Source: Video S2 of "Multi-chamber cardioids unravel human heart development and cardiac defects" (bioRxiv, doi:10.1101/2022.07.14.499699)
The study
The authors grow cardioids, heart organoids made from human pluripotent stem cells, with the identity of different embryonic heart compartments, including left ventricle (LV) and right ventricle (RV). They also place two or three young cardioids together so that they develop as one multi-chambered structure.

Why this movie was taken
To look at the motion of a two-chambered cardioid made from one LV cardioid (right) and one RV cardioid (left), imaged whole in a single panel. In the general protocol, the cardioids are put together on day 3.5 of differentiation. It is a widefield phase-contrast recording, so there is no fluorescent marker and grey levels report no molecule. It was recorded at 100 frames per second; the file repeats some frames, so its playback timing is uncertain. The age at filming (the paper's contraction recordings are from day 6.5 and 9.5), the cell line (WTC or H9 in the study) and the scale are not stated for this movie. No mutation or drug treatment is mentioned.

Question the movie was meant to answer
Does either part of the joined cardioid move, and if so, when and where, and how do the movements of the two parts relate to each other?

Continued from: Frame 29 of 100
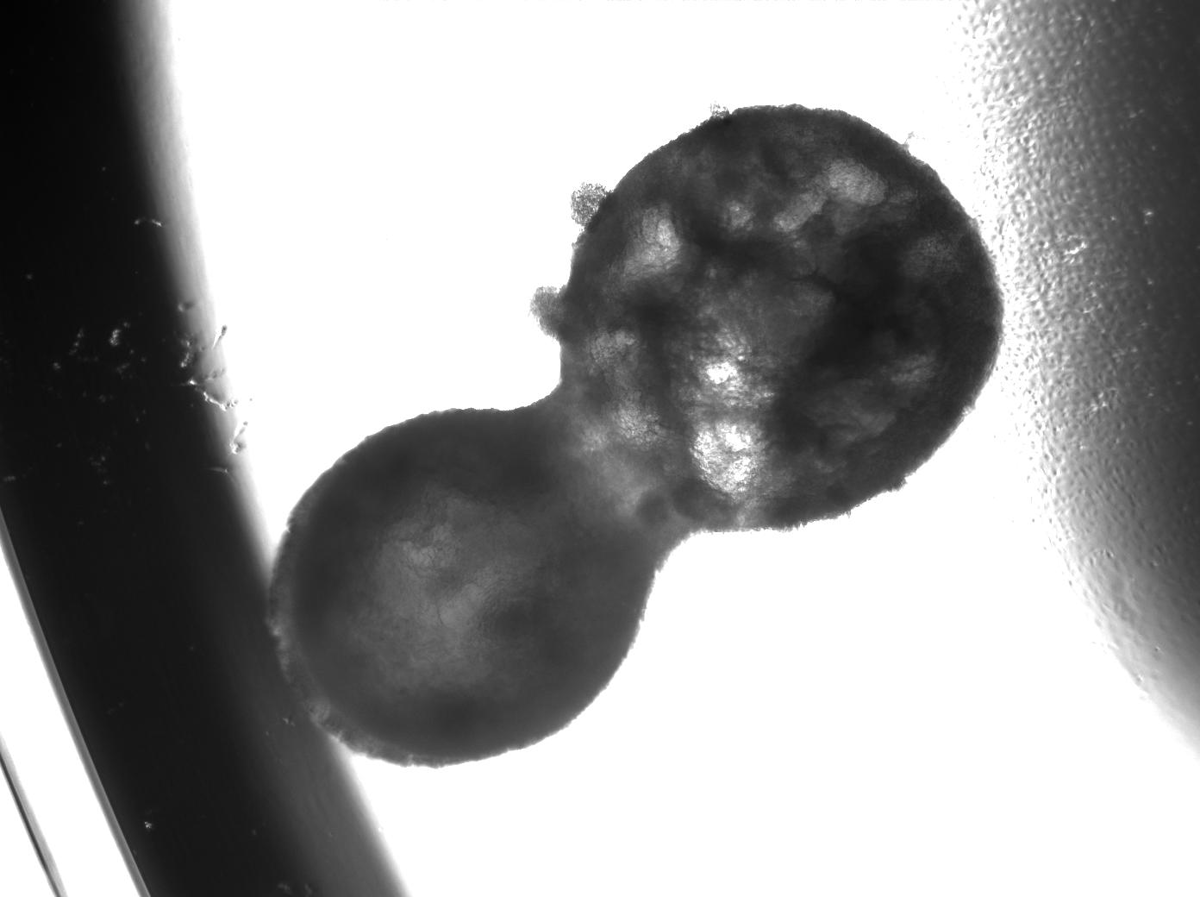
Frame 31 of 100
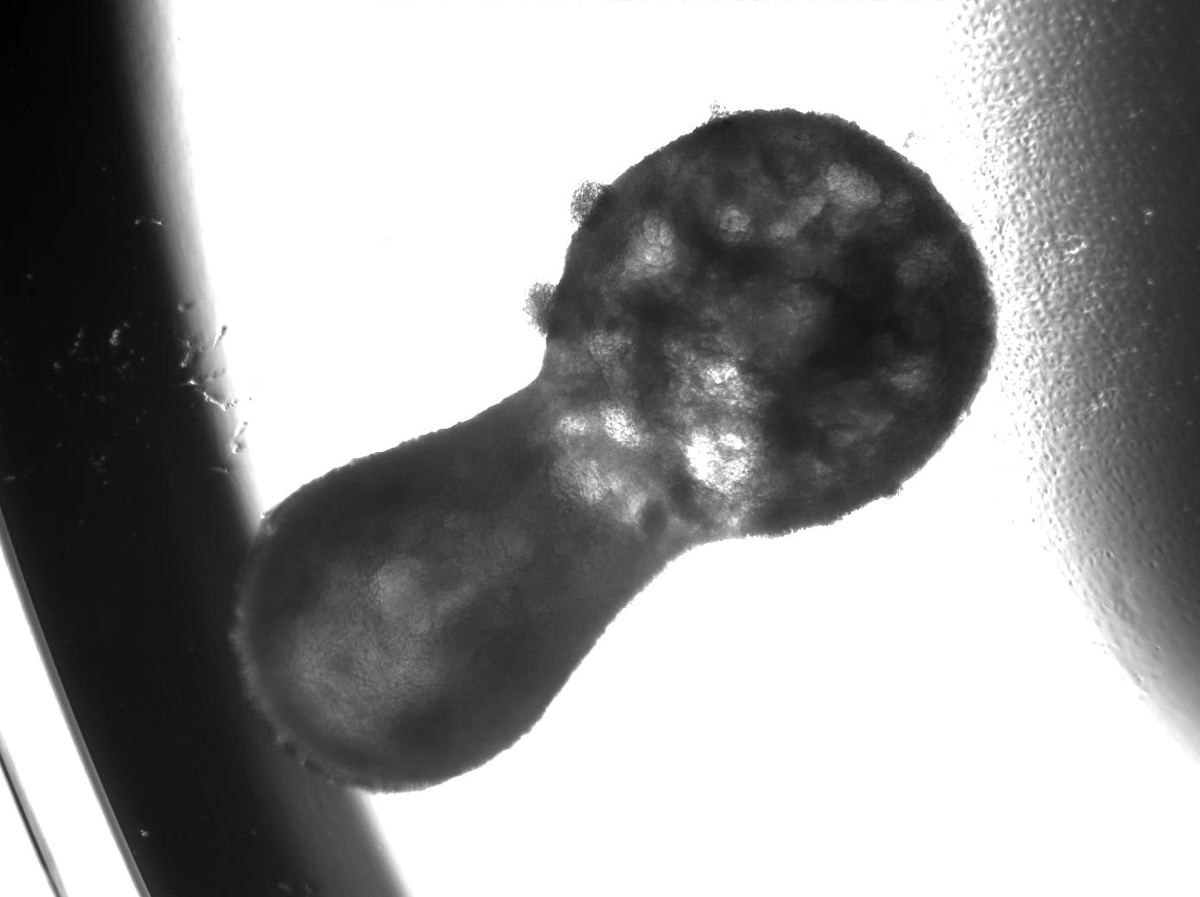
The third beat is spreading through the RV, from the wall beside the waist toward the free end. First the short neck lengthens modestly and darker tissue encroaches on the junction side of the pale centre. In the last step, the larger change, the neck broadens into a long taper and pushes the still-wide free end outward. A thin pale streak trails back along the chamber axis, perhaps the remaining lumen between thickening walls, so contracting cardiomyocytes are probably squeezing fluid ahead of them.

The junction's pale patches reopen and the adjoining LV margin moves back toward the RV. This fits relaxation behind the wave, although some fluid could also be returning from the RV if the cavities connect. The LV's far margin recoils inward by about 2% of the chamber's diameter, so the LV is probably relaxed well before the RV tip contracts.

With three beats following the same order, one-to-one coupling of LV, junction and RV is the simplest reading.

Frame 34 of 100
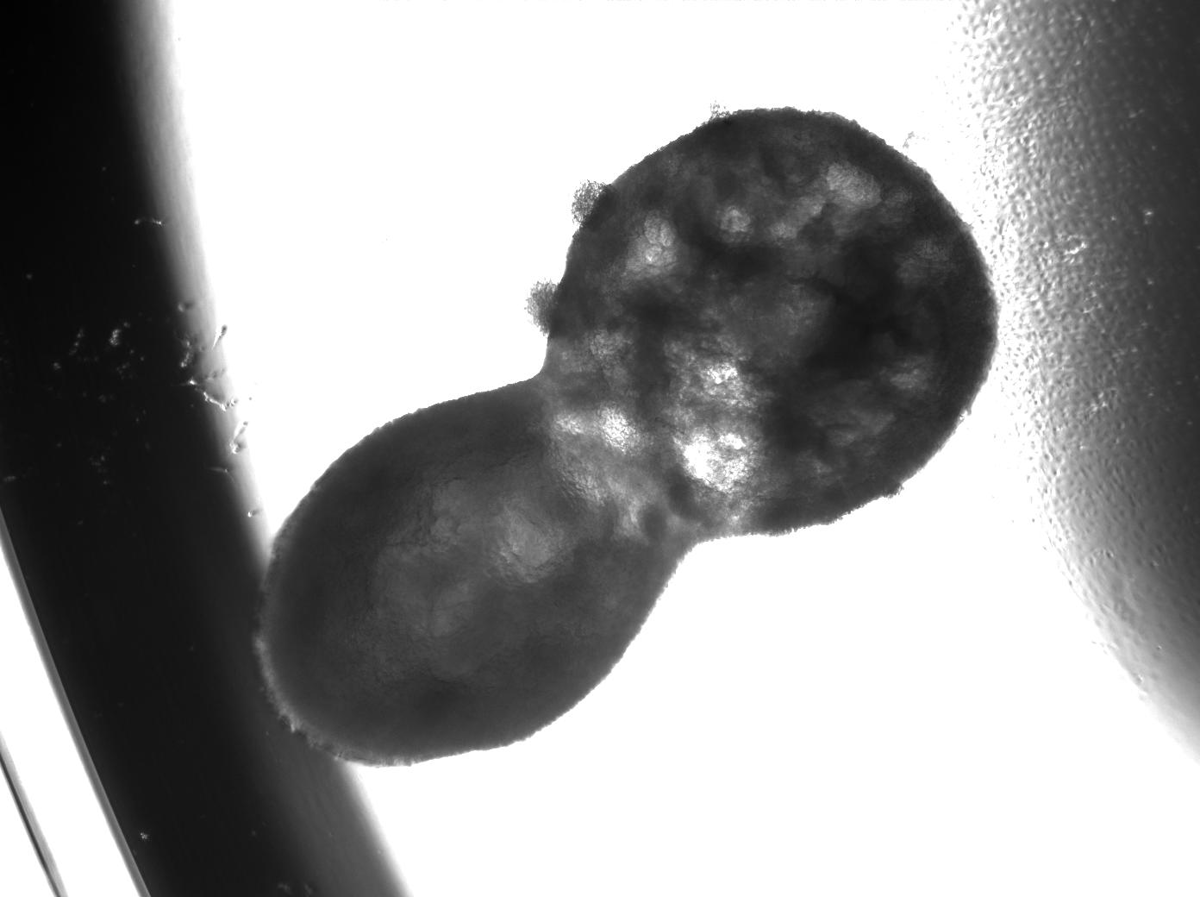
The third RV beat runs out to the free end while the wall behind it relaxes. The neck beside the waist reopens first, making the chamber an even tube with one pale area near the waist and another left at the tip. The tip then tapers and loses its pale area while the waist side broadens, so cardiomyocytes there are probably squeezing the last fluid back into relaxed wall. The final step is smaller: the tip draws back and the chamber rounds, probably as relaxation begins.

The waist-side wall lets go before the tip finishes tightening, so the wave's travel time is comparable to how long each region stays contracted. In the mature ventricle, fast conduction makes most of the wall shorten nearly together; here, slower spread probably produces the peristalsis-like squeeze.

The LV stays almost still, and the pale region at the waist narrows again under the refilling RV, as in both earlier beats.

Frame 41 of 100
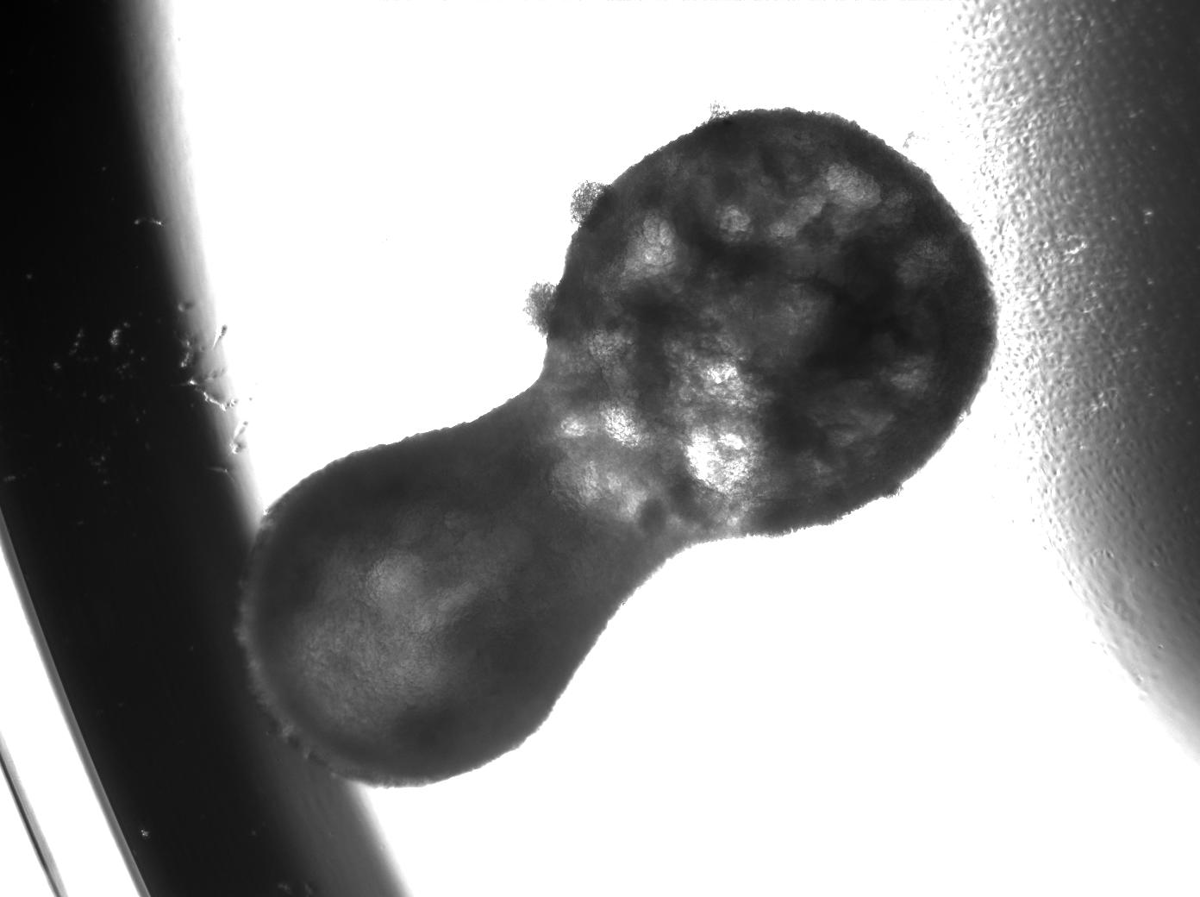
The RV finishes its third beat, and a fourth arrives on schedule. During the quiet phase, the free end loses its taper and becomes a broad, blunt ovoid. Its wall is probably relaxing as fluid spreads back toward the tip.

The LV then leads. Its flank opposite the clumps draws in and the other flank bulges, then draws in itself, while the RV outline still hardly changes. This small wave, about 1% of the LV's diameter, is probably active LV contraction. The junction follows abruptly: its pale patches dim, the LV's adjoining margin draws inward and its far margin swings outward, and the RV shortens and rounds up. A neck forms in the RV wall beside the waist and lengthens toward mid-chamber. In the last and largest step, the broad free end is pushed outward with the pale centre displaced into it, while the junction's patches reopen and the LV recoils. The roundest RV shape therefore marks the start of its squeeze, whereas the resting RV is a longer ovoid.

The 10–11-frame cycle persists, supporting a steady pacemaker and one-to-one LV–junction–RV coupling.

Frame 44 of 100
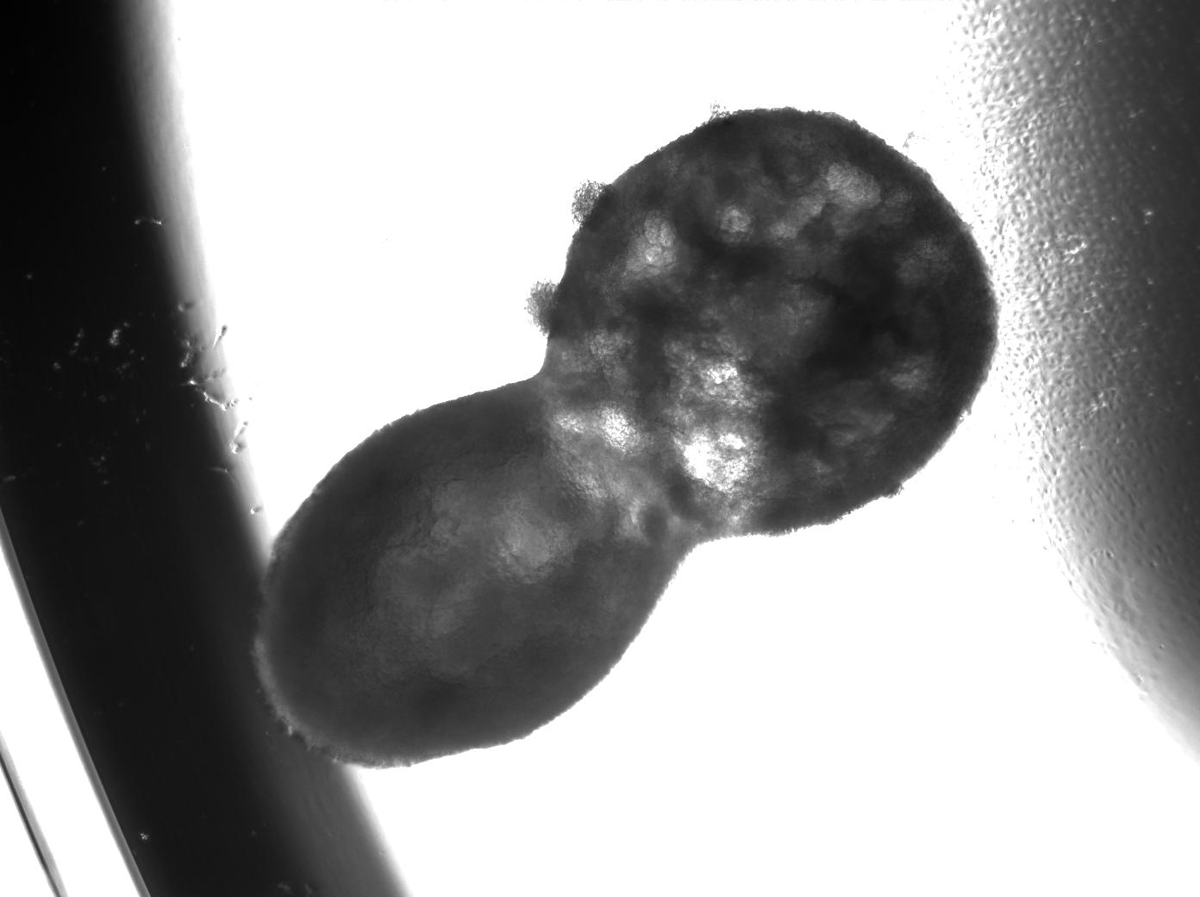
The fourth RV beat travels to the free end on the same path as the earlier three, while the wall behind it relaxes. The neck beside the waist reopens first, turning the chamber into an even tube with pale lumen strung along its axis. The waist side then swells and the free end narrows and darkens, as cardiomyocytes there probably thicken the wall and return fluid toward the junction, where the brightest pale area now lies. Finally the tip draws back and the chamber shortens and rounds, perhaps with relaxation already beginning.

Fine creases become clearer over the pale centre as the chamber shortens, possibly because the inner wall folds when its surface has to fit a shorter sac, although a focus shift could also reveal them.

The LV stays nearly still, and the pale region at the waist is again flattened by the refilling RV. The unchanging direction argues against a wandering pacemaker or re-entry, and for a fixed entry point near the waist.

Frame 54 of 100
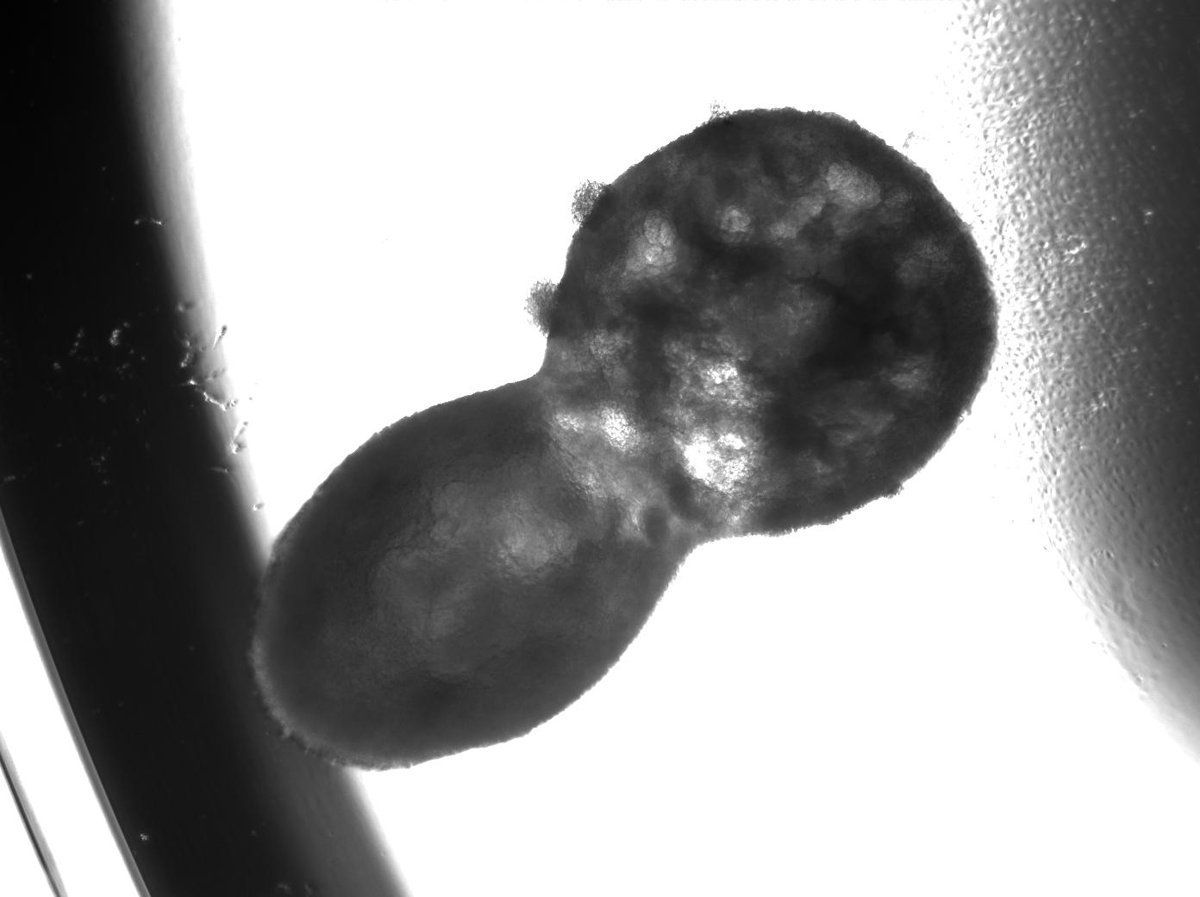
The joined cardioid completes one more full cycle, the fifth RV beat, and ends almost where it started. The RV's free end first relaxes from its taper into a blunt sac and pauses. The LV then moves: one flank and then the other draws in, and tissue at the waist is pushed toward the still-quiet RV. The junction contracts next: its pale patches dim, the waist narrows, the LV's far margin swings outward and the RV rounds up. As the patches reopen, the squeeze moves outward through a neck beside the waist, then a nearly even tube with pale lumen pushed to the tip. Last, the tip tapers and the pale centre swings back toward the waist.

The RV is now slightly more extended than in the previous frame, so it sits just short of the same phase, which fits a cycle slightly longer than 10 frames. Its near-identical return suggests that each wave releases fully and that fluid is redistributed with little net loss, as in a closed chamber, although a projected outline cannot measure volume.

The LV's outline and internal pattern are also restored. Its early movement comes while the RV is at rest, so it is probably LV contraction; the later outward swing may be partly passive.

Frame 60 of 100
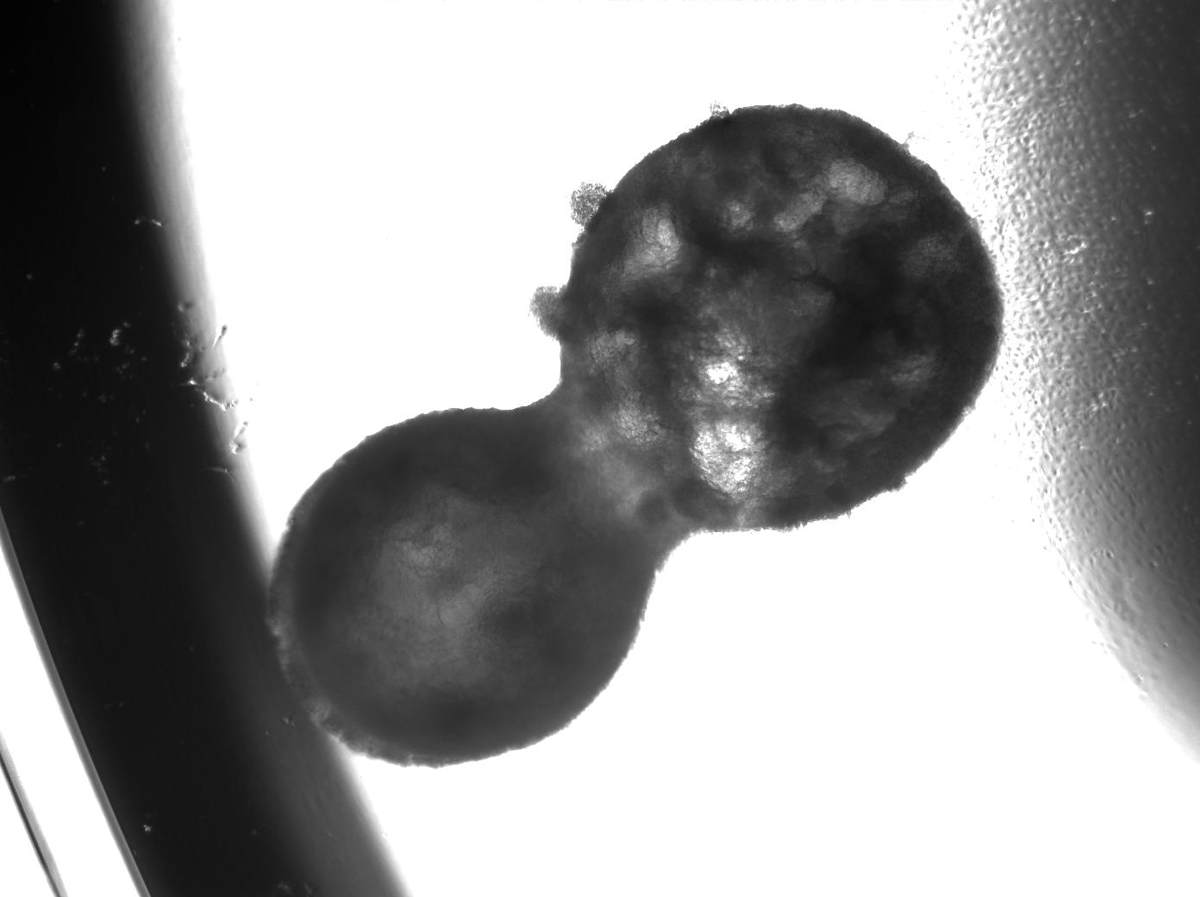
The RV cardioid finishes relaxing from its fifth beat, and a sixth begins, again with the LV moving first. The free end loses its taper and draws back until the chamber is a blunt ovoid, then stays almost unchanged for a short quiet phase. In cardiomyocytes generally, calcium is being pumped back into the sarcoplasmic reticulum during such a pause, so the wall has probably recovered excitability before the next impulse arrives.

Near the end of this pause the LV draws in along one flank and then the other, shrinking its outline by about 1%, and its waist side shifts toward the RV. The RV is moved bodily but not yet indented, which fits an LV contraction pushing on a resting neighbour.

The junction then tightens abruptly: the pale patch on the RV side of the waist dims, the adjoining LV margin draws inward and the far LV margin swings outward. In the last step a neck forms in the neighbouring RV wall, while the rest rounds up and its pale centre shifts toward the still-relaxed tip. The larger pale patches just inside the LV stay bright, which places the strongest tightening in the bridge itself. The beat keeps its 10–11-frame rhythm with none skipped.

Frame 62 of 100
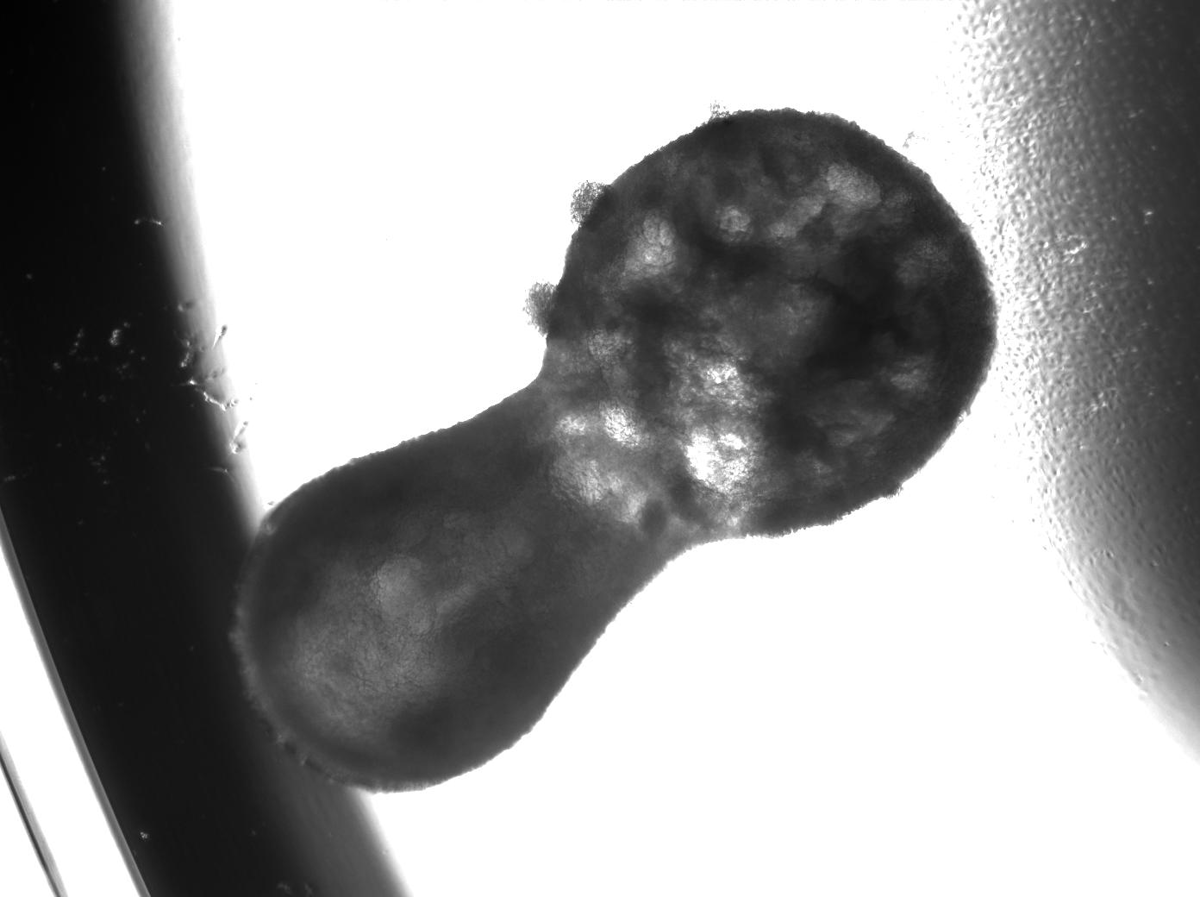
The sixth beat now spreads from the junction into the RV. The neck beside the waist first lengthens modestly, and darker tissue with a rounded edge pushes into the pale centre from its junction side, bending it into a crescent. Contracting wall is probably thickening or buckling into the lumen there, unevenly around the chamber. In the last and larger step, the neck broadens to mid-chamber and the still-wide free end is driven outward, leaving a thin pale streak along the axis that is probably narrowed lumen.

The junction's pale patches already brighten and spread in the first step, before the RV's large elongation. Its relaxation therefore probably begins on its own, with stretch or returning fluid adding later rather than causing the reopening.

The LV's adjoining margin moves back toward the RV and its far margin recoils inward. The LV, which moved before the junction, is thus probably relaxing while the RV squeezes, so the two chambers contract one after the other rather than together.

